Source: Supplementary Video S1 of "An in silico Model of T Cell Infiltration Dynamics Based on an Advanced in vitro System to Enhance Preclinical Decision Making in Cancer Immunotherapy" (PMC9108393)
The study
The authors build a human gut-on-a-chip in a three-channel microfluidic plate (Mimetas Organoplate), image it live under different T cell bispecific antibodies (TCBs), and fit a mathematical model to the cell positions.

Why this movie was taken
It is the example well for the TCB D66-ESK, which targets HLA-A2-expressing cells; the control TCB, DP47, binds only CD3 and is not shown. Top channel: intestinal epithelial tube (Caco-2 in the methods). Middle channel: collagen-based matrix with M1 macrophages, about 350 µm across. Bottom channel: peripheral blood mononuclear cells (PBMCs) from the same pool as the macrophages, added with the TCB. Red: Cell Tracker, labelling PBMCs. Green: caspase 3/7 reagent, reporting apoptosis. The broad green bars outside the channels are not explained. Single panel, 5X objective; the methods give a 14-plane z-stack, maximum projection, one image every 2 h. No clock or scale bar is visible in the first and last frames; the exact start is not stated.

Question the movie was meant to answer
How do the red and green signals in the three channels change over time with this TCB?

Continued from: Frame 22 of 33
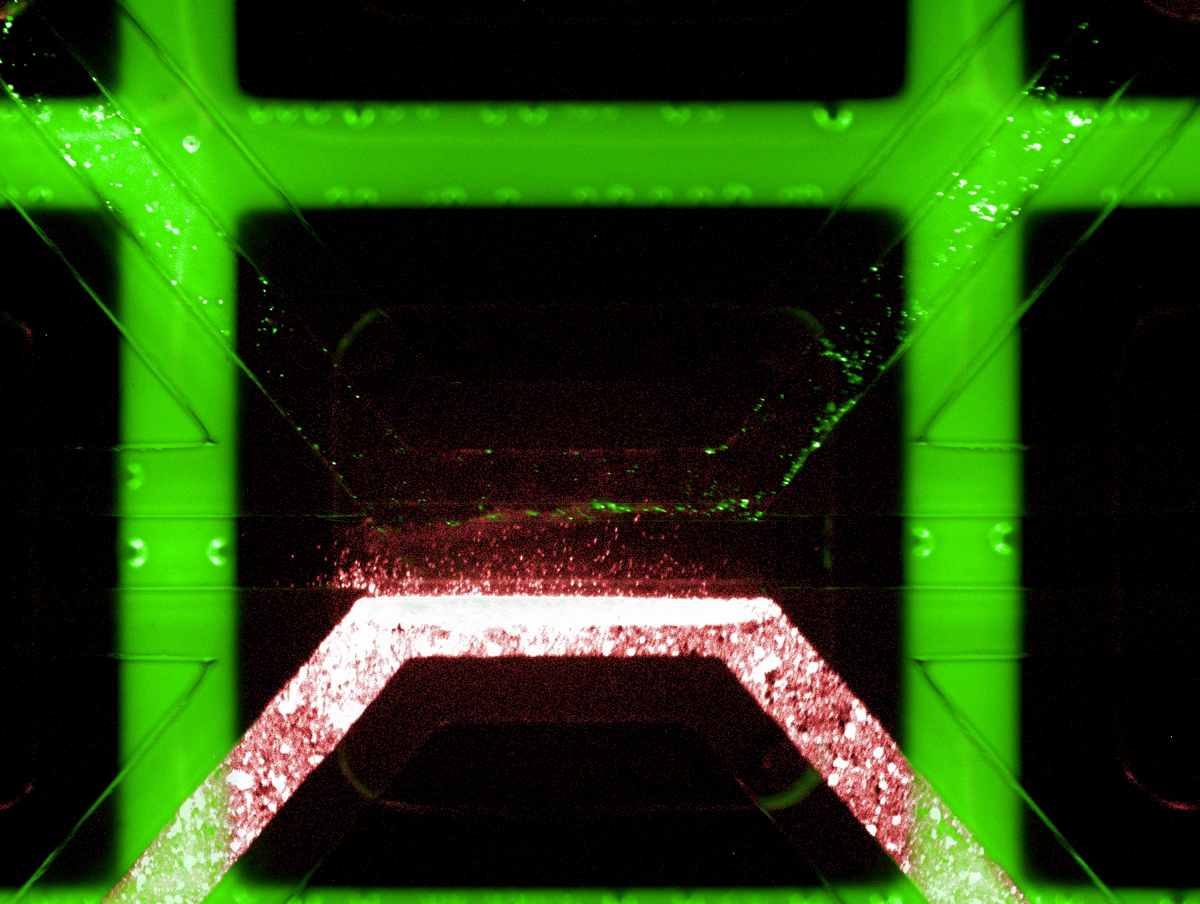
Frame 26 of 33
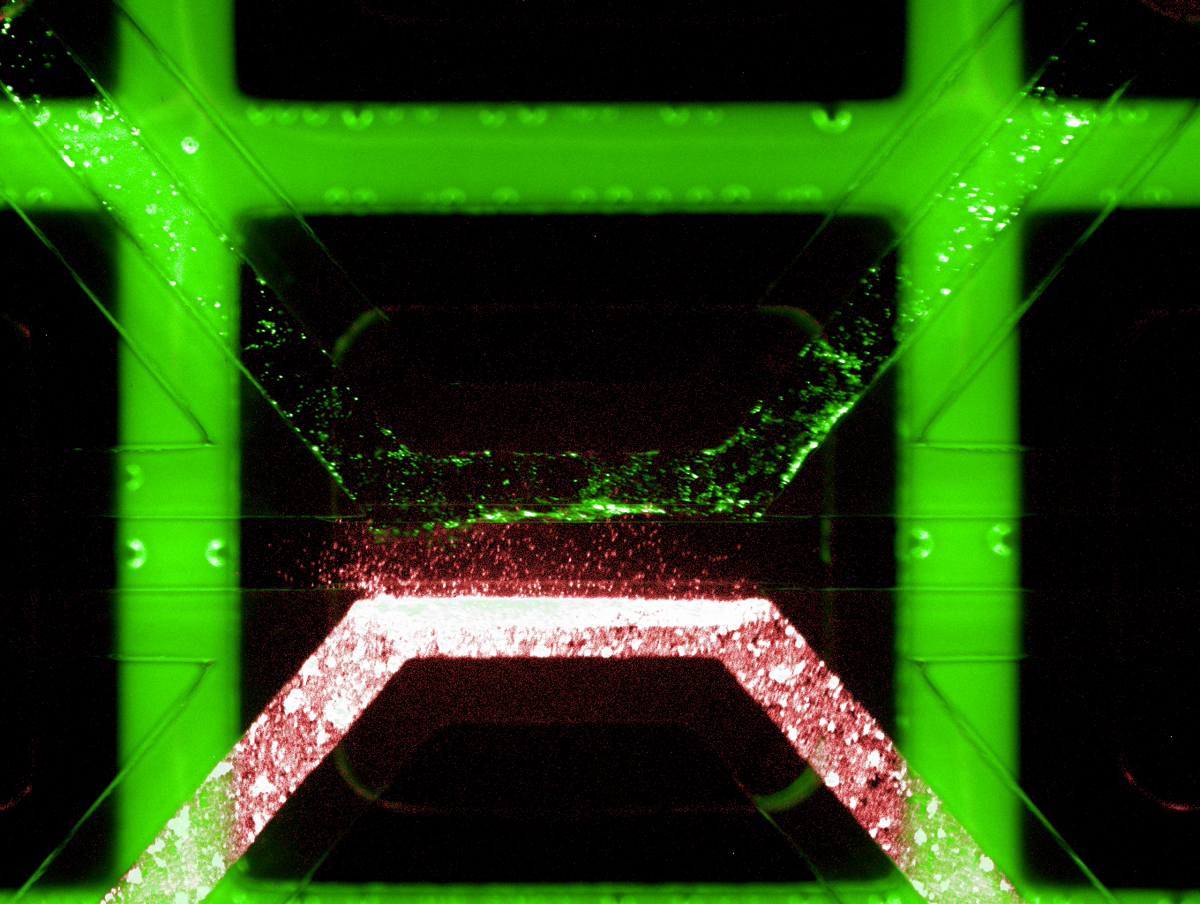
The epithelium's apoptosis is now accelerating from wall-restricted to tube-wide. Every 2 h adds more than the last: caspase 3/7-positive cells multiply across the whole width of the main tube, fill the left arm and thicken the right. Earlier spots mostly persist, and the basal edge becomes a bright, nearly continuous band, so death outpaces clearance and the barrier is probably failing.

PBMCs meanwhile occupy the collagen more evenly; about twice as many now lie in the half nearer the epithelium, some close to the dying wall. TCB-bridged T cells could kill there by contact, since Caco-2 cells are reported to be HLA-A2-positive. However, few labelled cells are resolved inside the tube, and death stays densest toward the right, where invasion is thinner. Soluble TNF and IFN-γ, or loss of support from dying neighbours, could help spread it; in another bispecific system these cytokines killed distant target-negative cells without T cells accumulating beside them (PMC11967296).

On the gel side of the left border, blurred caspase 3/7-positive bodies increase where the basal edge dips into the collagen, so they are most simply epithelium bulging into the gel, although macrophages or T cells are not excluded. The rest of the matrix shows no positive cells, weakening my guess that TCB-targeted macrophages held T cells back, although non-lethal contacts remain possible.

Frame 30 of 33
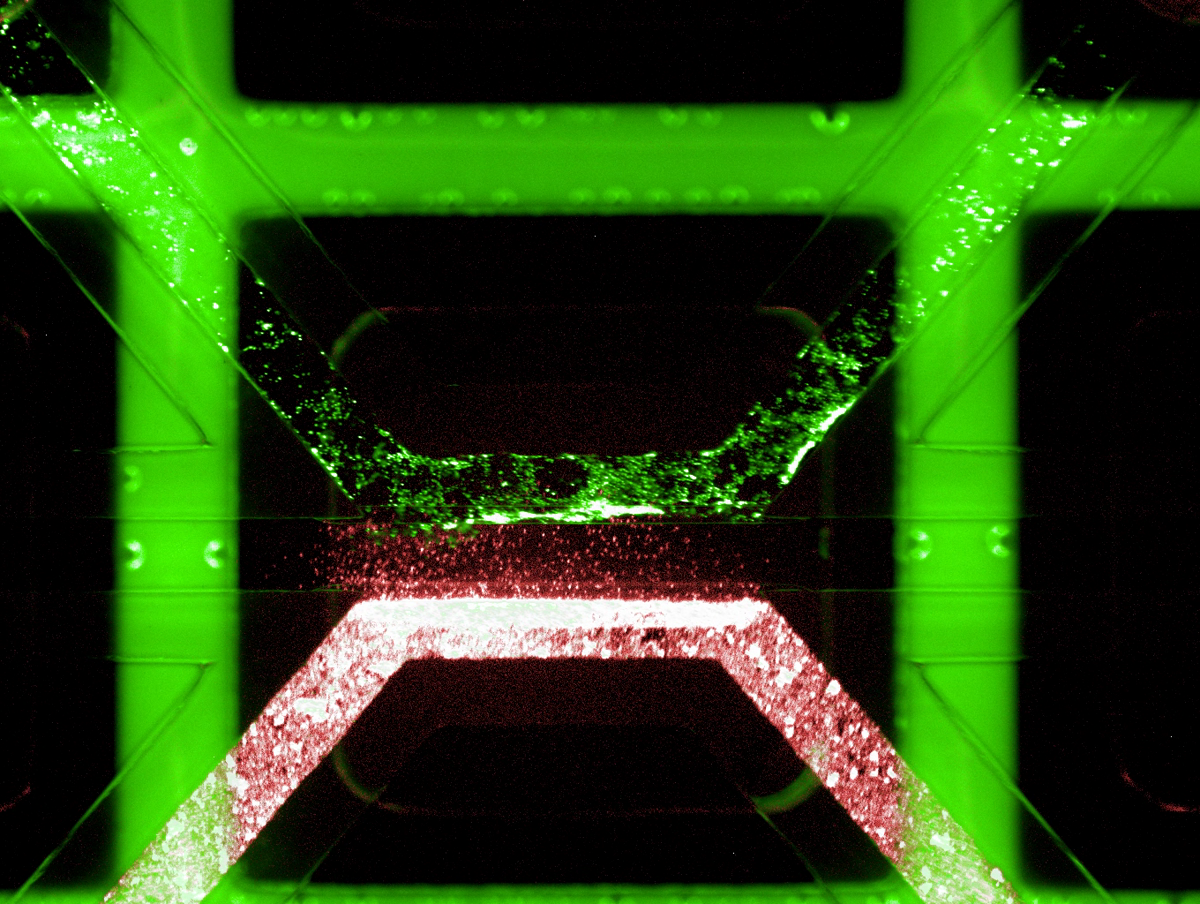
The epithelium's apoptosis is now spreading by filling in: caspase 3/7-positive cells appear between earlier ones until much of the main tube and its right arm is densely marked. The gain is largest in the first 2 h or so, then slows on the right side of the main tube, as expected when fewer intact cells are left between the marked ones. The dense patch near the tube's middle, which already crosses the tube, fills from the basal edge toward the opposite wall, as expected if death spreads locally from the gel-facing side. An oval area beside it stays largely negative, holding either surviving epithelium or a gap where cells have detached; this view cannot distinguish them.

PBMC numbers and depth in the collagen rise only slightly, with labelled cells still reaching the dying wall. Killing therefore continues without a matching influx, perhaps through serial killing by T cells already there, cytokines, or delayed death of cells hit earlier. Only a few faint labelled specks lie inside the tube, so mass infiltration is not seen.

In their own channel, PBMCs leave small dark gaps toward the right, probably by contracting into clusters or detaching. A faint caspase-channel tint there cannot establish PBMC death because the signal is saturated.

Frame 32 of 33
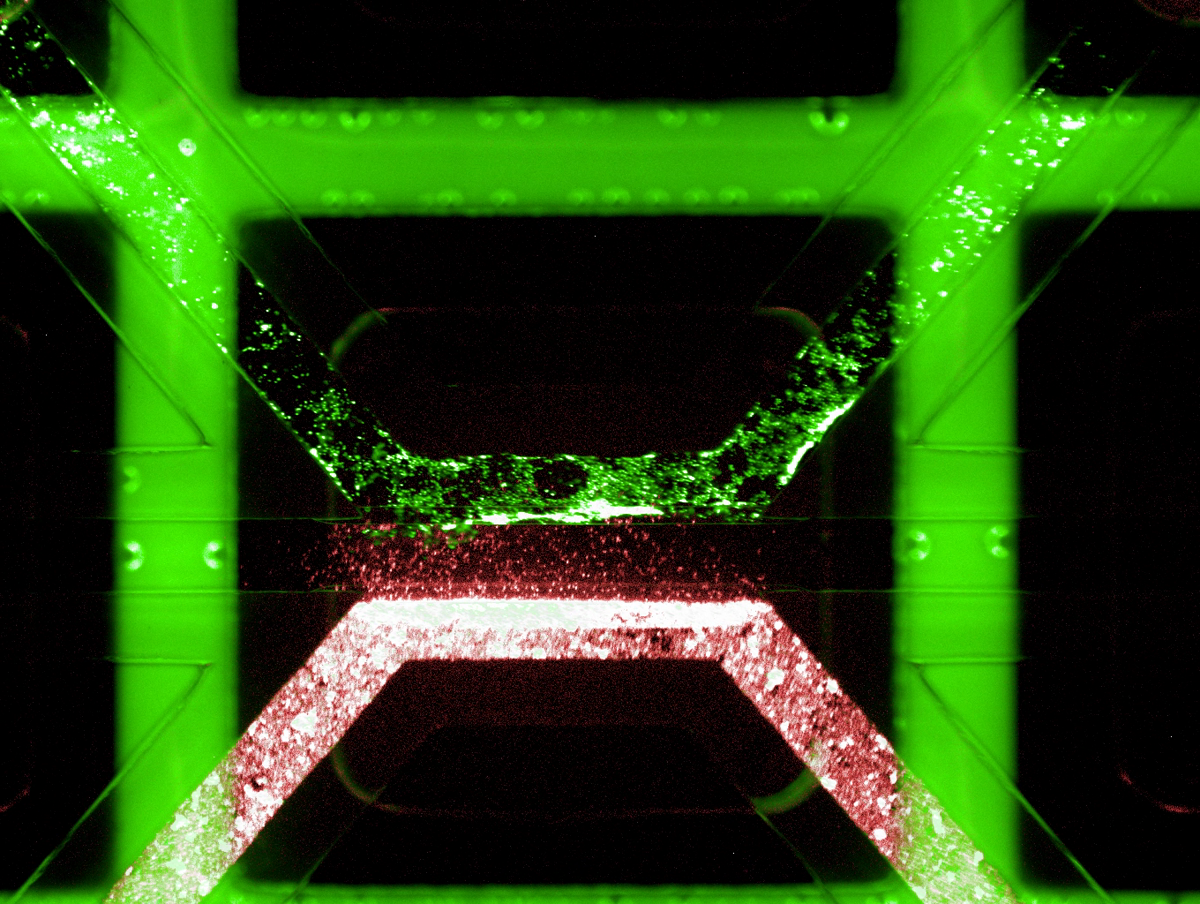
The epithelium's apoptosis has slowed to small additions over these 4 h or so. The caspase 3/7-positive band along the basal edge, the dense middle patch and the thick right arm wall keep nearly the same form. The wave may be running short of intact targets, though the interval is too short to call a plateau. The oval negative area also persists, so any living cells there have not joined, which slightly favours a gap left by detached cells.

PBMCs show no net advance in the collagen, and only a few faint labelled specks lie inside the tube. In their own channel, the clusters rearrange and the dark gaps shrink and reopen in slightly different places, so contraction or cell movement explains much of the change. Some slow thinning of the right arm by detachment or death is not excluded.

On the gel side of the left border, the blurred caspase 3/7-positive bodies persist and thicken slightly, among dense labelled cells. They keep to the stretch where the epithelium's basal edge dips into the gel, so dying epithelium remains the simplest reading, with macrophages or T cells possible in this projection. The rest of the matrix stays negative.

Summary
This gut model places an HLA-A2-directed TCB between T cells and an epithelial tube, with a macrophage-bearing collagen gel that T cells must cross before they can kill by contact. Times assume 2 h per frame from frame 1. PBMCs began entering the gel by about 6 h and their leaders were halfway across by 14 h. Depth then stalled until about 32 h, while more cells filled the entry border and PBMCs in their own channel formed compact clusters, possibly through activation. A few early deaths in the main tube faded, but caspase 3/7-positive cells at the far end of the right arm persisted from about 10 h and multiplied from about 20 h. Between 26 and 34 h apoptosis spread down both side arms. By 42 h it lined the gel-facing wall, while invasion had deepened and a few PBMCs had come near that wall. Death then accelerated across the main tube, gained most around 50–52 h, and slowed by 62 h. Direct TCB killing is plausible, but no T cell–epithelium contact is resolved, and cytokines may contribute.

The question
The movie answers this clearly for the matrix and tube, and partly for the PBMC channel. Cell Tracker stays concentrated in the PBMC channel. Labelled cells enter the matrix (frames 4–8), hold their depth (8–17), then spread to the epithelial border (18–28) and change little after; only a few faint specks appear inside the tube. Caspase 3/7 signal is nearly absent from the main tube early on, builds first at the far end of the right arm (6–14), multiplies down both arms (14–18), lines the basal edge (22), then fills the tube (24–32). The matrix stays caspase-negative except along its left border, where positive bodies follow the dipping epithelial edge (from 22). Saturation prevents judging PBMC death. A one-step dimming of the whole field between frames 13 and 14 rules out comparing intensities across it, and the last frame repeats frame 32. Without DP47, none of this can be assigned to the TCB.

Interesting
1. Epithelial death starts in the outer side arms, hours before the labelled front deepens, and is densest toward the right, where invasion is thinnest. This could mean soluble TNF and IFN-γ, which kill human intestinal epithelial cells together (PMC8459343), or stressed epithelium near the inlets. I am confident of the pattern on the right but not the cause; haze hides the far left arm until frame 14. Cytokine blockade, and wells with DP47 or without PBMCs, would test it.

2. PBMC invasion pauses in depth as clusters form in the source channel, then resumes. Activation or macrophage contacts may hold T cells before release. The pause is fairly sure, its cause a guess. Faster single-cell tracking, activation markers and macrophage-free gels would separate these.

3. Late caspase-positive bodies lie just on the matrix side of the left border, where PBMCs are dense. They appear along the epithelial edge where it dips into the gel, so bulging epithelium is most likely, with macrophages or T cells possible; projection hides depth, so confidence is moderate. Confocal stacks stained for EpCAM, CD68 and CD3 would identify them, and HLA-A2 typing of the donor would show whether macrophages could be targets.

